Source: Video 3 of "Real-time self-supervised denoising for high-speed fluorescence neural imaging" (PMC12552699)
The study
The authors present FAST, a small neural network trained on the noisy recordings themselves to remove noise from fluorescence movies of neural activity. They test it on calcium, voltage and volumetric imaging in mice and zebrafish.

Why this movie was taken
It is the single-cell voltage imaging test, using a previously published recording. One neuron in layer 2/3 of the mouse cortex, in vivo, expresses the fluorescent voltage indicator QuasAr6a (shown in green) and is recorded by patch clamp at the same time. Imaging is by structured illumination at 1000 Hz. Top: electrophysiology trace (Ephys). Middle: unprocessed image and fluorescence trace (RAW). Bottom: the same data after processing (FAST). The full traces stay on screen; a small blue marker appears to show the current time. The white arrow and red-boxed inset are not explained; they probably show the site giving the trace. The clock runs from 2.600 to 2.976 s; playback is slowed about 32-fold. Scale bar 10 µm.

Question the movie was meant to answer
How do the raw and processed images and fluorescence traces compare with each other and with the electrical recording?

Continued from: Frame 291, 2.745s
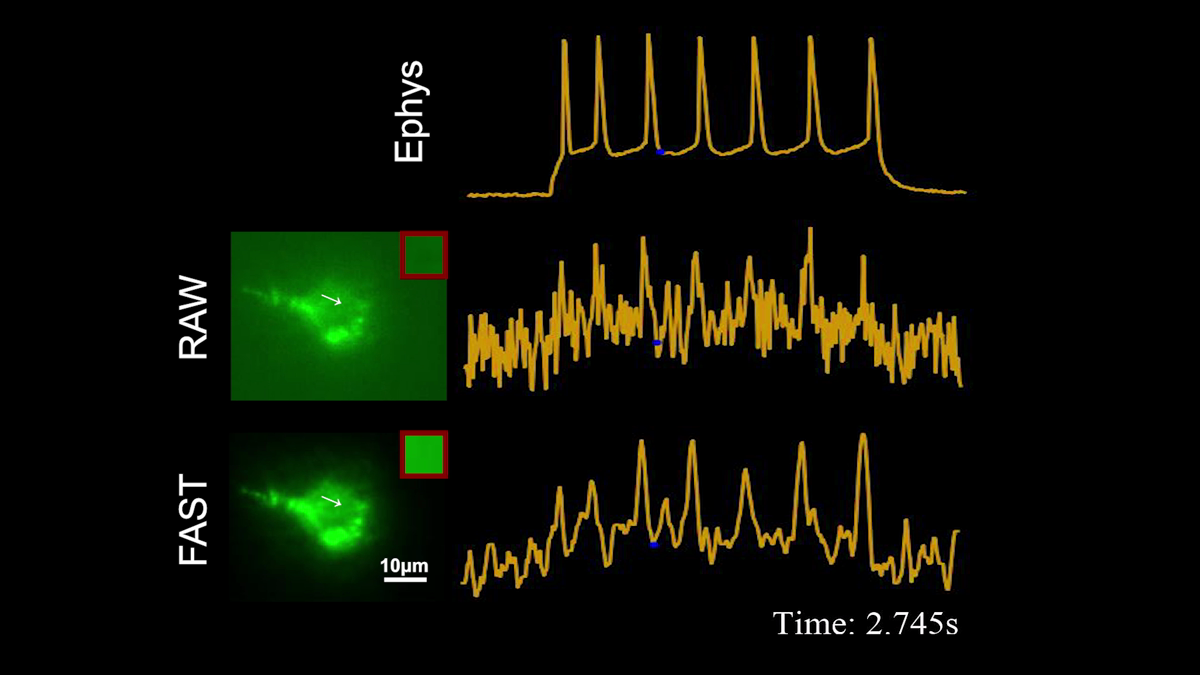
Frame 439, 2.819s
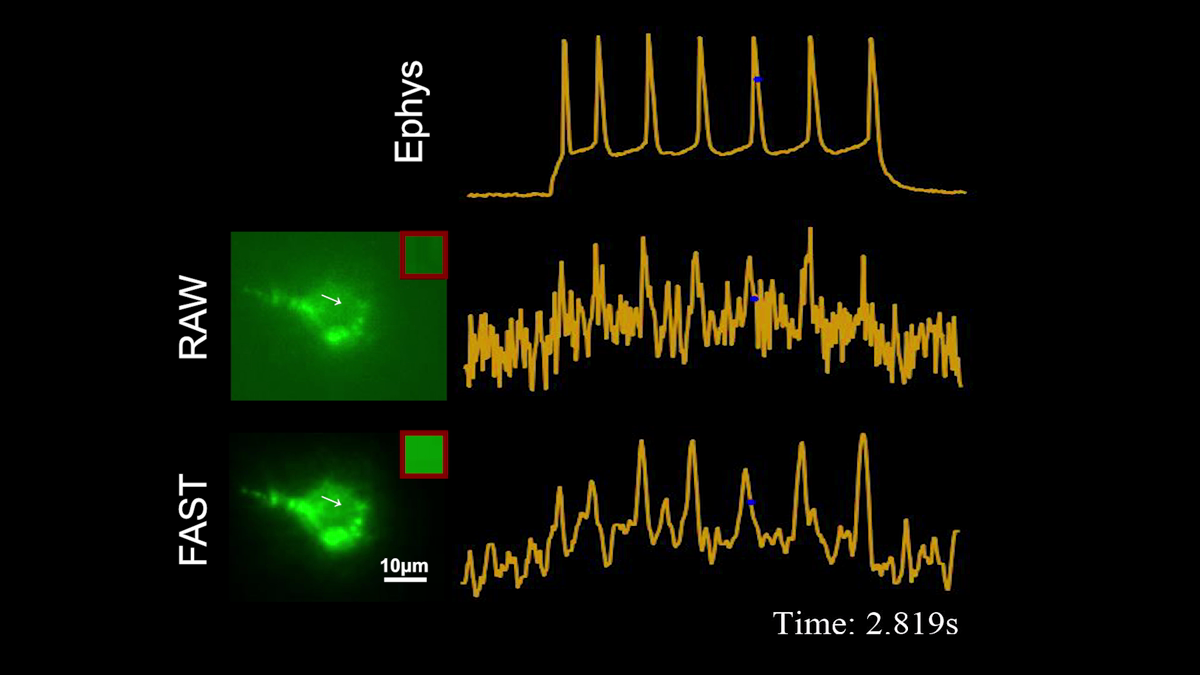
The neuron fires its fourth spike near 2.775 s, and by 2.819 s it is repolarizing from its fifth, which peaked near 2.816 s. These intervals, about 39 and 41 ms, lengthen only slightly after the early jump from 26 to 38 ms, so most of the adaptation is over. Potassium current added by each spike, and sodium channels lost to inactivation, probably now nearly recover before the next.

QuasAr6a marks both spikes, but FAST makes the fifth clearly shorter than the fourth while the electrode shows nearly equal heights. FAST nears its fifth peak at 2.814 s, with the electrode still at the foot, and is back at plateau level at 2.780 s, with the electrode near half height. Raw is also high at 2.814 s. Light cannot truly precede the voltage it reports, so this favours a timing offset over simple widening.

Near 2.754 s FAST forms a bump almost as tall as its first spike, without an electrical spike. The pictured soma shows no matching brightening then or in the following 10 ms, only the fourth spike, near 2.782 s. The bump is therefore probably residual noise that a low threshold would miscount.

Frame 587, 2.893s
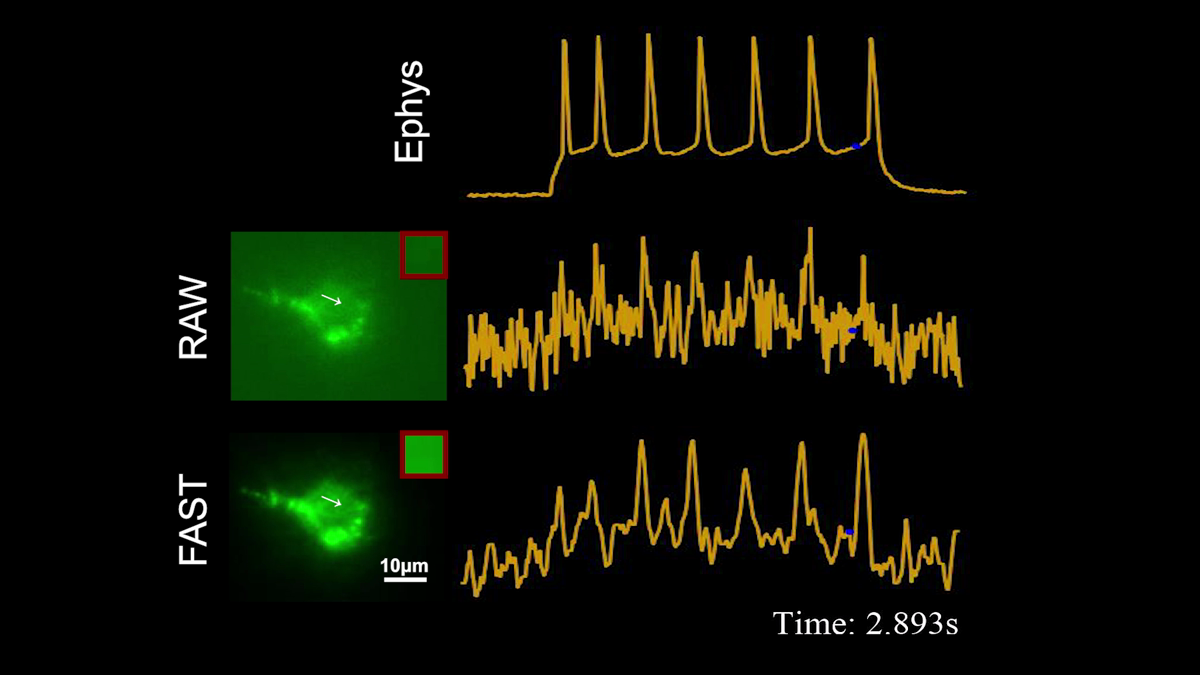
The neuron finishes repolarizing from its fifth spike, fires a sixth near 2.859 s, and by 2.893 s is climbing slowly toward the seventh, about 12 ms away. The interval stretches to roughly 43 ms, so slow adaptation continues. Spikes keep nearly the same height, and the lows between them get no deeper. The takeoff level does creep up, from about a quarter of the way from rest to peak for the first spike to about a third for the second through fifth, and slightly higher here. Slow sodium-channel inactivation, which can raise threshold for tens of milliseconds (PMC3704820), fits this. Slow potassium current can also raise threshold (PMC4860204), so the brake stays unidentified.

QuasAr6a again marks the spike. At 2.854 s, with the electrode at the foot, FAST is about halfway up its rise while raw is only mid-range. Two effects probably add. The soma's picture lag behind the electrode shrinks from about 8 ms at the first spike to about 5 ms here, even in raw, so the two clocks drift apart. FAST also begins its soma brightening before raw does, as borrowing from later frames would predict. Raw's tallest peak, near 2.862 s, is probably noise added to real depolarization.

FAST sinks into its resting range around 2.878–2.883 s, wrongly suggesting repolarization to rest, then recovers to a raised level by 2.893 s.

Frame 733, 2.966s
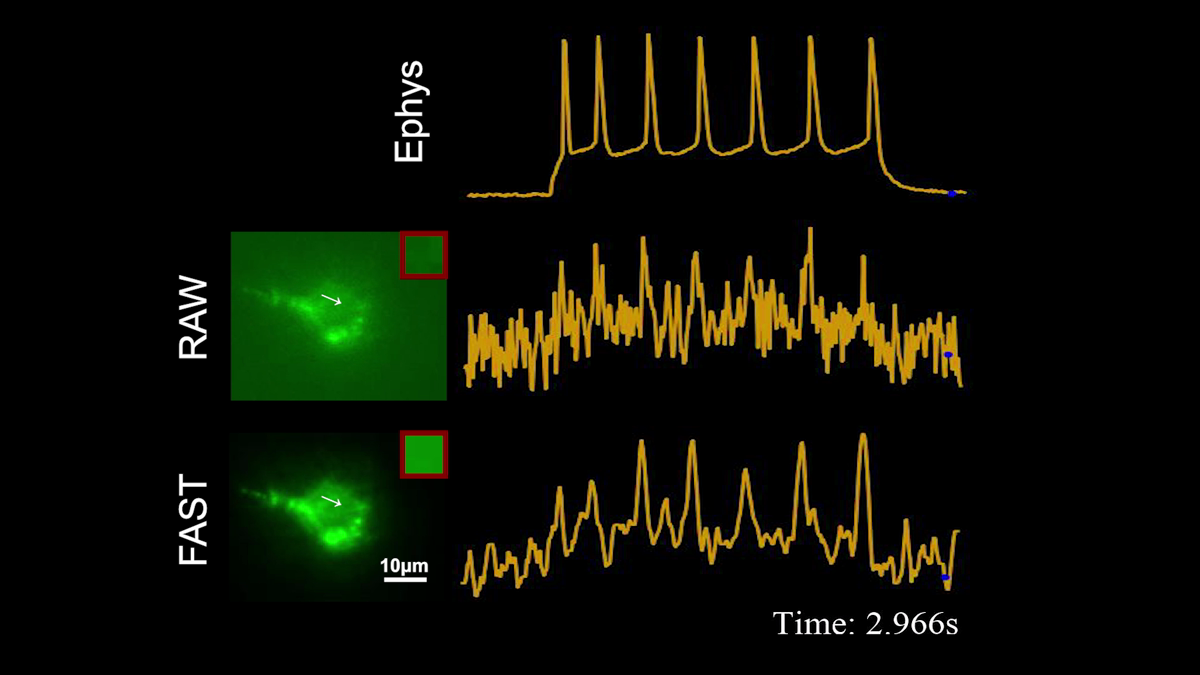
The neuron fires its seventh and last spike near 2.905 s, about 46 ms after the sixth, then returns almost to rest. Voltage falls straight through the old plateau, so the probably injected current seems to have ended near 2.91 s. It drops quickly at first, then slowly, as resting conductances drain the membrane's stored charge, and it is still slightly above baseline at 2.966 s. It never undershoots rest. A large slow potassium current would usually pull it below, unless rest lies near the potassium reversal potential.

QuasAr6a marks this spike unequally. Raw has only a brief peak at 2.902 s, with the electrode still at the foot, and is not distinctive at the electrical peak itself. FAST is broad and marginally its tallest, despite similar electrical heights, and reaches resting levels before the membrane does. FAST then bumps near 2.937 s, above its entire pre-step range but below all seven spikes. The electrode decays smoothly there and raw is near its floor, so this is probably residual noise.

The soma as a whole follows the membrane more closely: it brightens near 2.910 s, now only 4 ms late, then fades with a slow tail to about its pre-step level. That argues for real optical reporting of the sustained depolarization, with little bleaching.

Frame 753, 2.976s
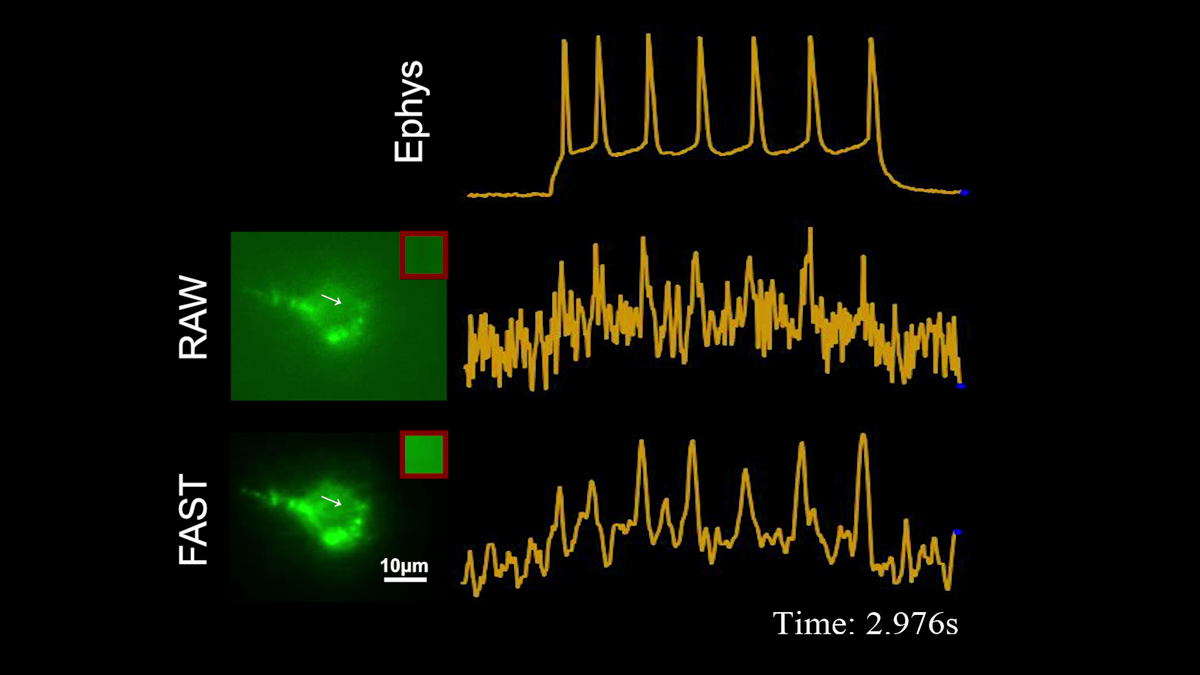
The neuron has all but settled back to rest. The electrode's slow tail flattens over these last 10 ms, ending a hair above the old baseline with no spike or synaptic potential. Leak conductances have drained nearly all the charge left by the depolarizing step.

The plotted FAST signal tells a different story, falling to one of its lowest points at 2.968 s, then rising by 2.974 s to about the level of the earlier plateau. A real somatic depolarization that large should show at the pipette. Raw jumps high at 2.971 s but ends near its floor at 2.976 s, while FAST stays up. If this is the end of the processed recording, FAST has no later frames to draw on and may be least reliable here.

Overall, both optical traces peak near all seven spikes, though raw's seventh is brief and early, and FAST makes them easier to see. A threshold could separate FAST's spikes, but only just, because of the 2.754 s bump. In these plotted traces, spike height, subthreshold voltage and small events still need the electrode. Brightness averaged over the pictured soma shows all seven spikes and the plateau clearly, even without FAST.

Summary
This layer 2/3 neuron turns inward current into millisecond-scale voltage spikes, which QuasAr6a in its membrane reports as brightening while a pipette measures the voltage directly. The electrode was flat at rest until about 2.662 s. A depolarizing current, probably injected, then charged the membrane to threshold. Seven spikes peaked near 2.672, 2.698, 2.736, 2.775, 2.816, 2.859 and 2.905 s.

Sodium channels presumably drove each upstroke, and their inactivation plus potassium current ended it. The continuing current held the cell on a raised plateau and climbed it back to threshold. Intervals lengthened from about 26 ms to 38 ms, then gradually to 46 ms, while spike height barely changed. This is spike-frequency adaptation. The current apparently stopped near 2.91 s, and resting conductances drained the remaining charge over tens of milliseconds, leaving the cell almost at rest by 2.976 s. The soma and process brightened with every spike and stayed brighter through the plateau, and the labelled soma kept its shape.

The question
Partly answered. Spike detection is clear: raw and FAST both peak within a few milliseconds of all seven electrical spikes (2.672–2.905 s), though raw's seventh is a brief peak 3 ms early. FAST removes most frame-to-frame jitter and shows the cell against a darker background, though display scaling may contribute.

The plotted FAST trace is less faithful to voltage. It swings while the electrode is flat (2.600–2.639 s, 2.976 s), forms a false bump at 2.754 s, falls to resting levels during the plateau (near 2.710 s), and gives unequal heights to nearly equal spikes. A threshold could separate the spikes in either trace, with only a narrow margin above the largest noise peaks, so FAST's detection advantage is not proven by seven spikes.

The pictures show that the indicator does better than the traces. Averaged over the soma, even raw brightness shows the charging, all seven spikes at nearly equal height, the plateau at about 30% of the spike rise (27% at the electrode) and the slow final decay. The plotted traces probably sample a much smaller, photon-poor region. The gain from FAST therefore depends on the region: averaging over the cell already removes most noise, and there FAST starts spikes slightly early and widens them by 1–2 ms.

Timing needs care. The picture runs behind the electrode by about 8 ms at the first spike but only 4 ms at the last, while its delay behind the optical traces stays near 7 ms. The optical and electrical clocks therefore seem to drift apart by almost 4 ms, which probably explains why later optical spikes appear to start before the voltage rises.

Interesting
The neuron adapts without undershooting rest, and later spikes take off from a higher voltage than the first while the lows between spikes do not deepen. The adaptation is certain and the takeoff shift fairly sure, given 1 ms sampling. Slow sodium-channel inactivation is known to raise threshold for tens of milliseconds in models of neocortical cells (PMC3704820), but slow potassium current can do so too (PMC4860204). Blocking M-type or calcium-activated potassium channels, and stepping from different holding potentials, would help separate these.

Spikes broaden, from about 3.6 to 4.9 ms at half height. I am confident, because the whole-soma raw brightness broadens as well, independently of the pipette. Inactivation of fast potassium channels is a plausible cause, and broader spikes could admit more calcium. These spikes are wide for warm cortex, so cool tissue or slow recording may contribute. Partial potassium-channel block, calcium imaging and measured temperature would test this.

Rim, bright patches, soma centre and process all brighten together within about a millisecond and with the same plateau-to-spike ratio. This suggests nearly uniform depolarization, including the proximal process. Out-of-focus membrane light probably explains the response over the centre, so it does not show that retained indicator inside the cell senses voltage. Optical sectioning, or recording faster than 1000 Hz, would show which membrane responds and whether spikes spread with a delay.

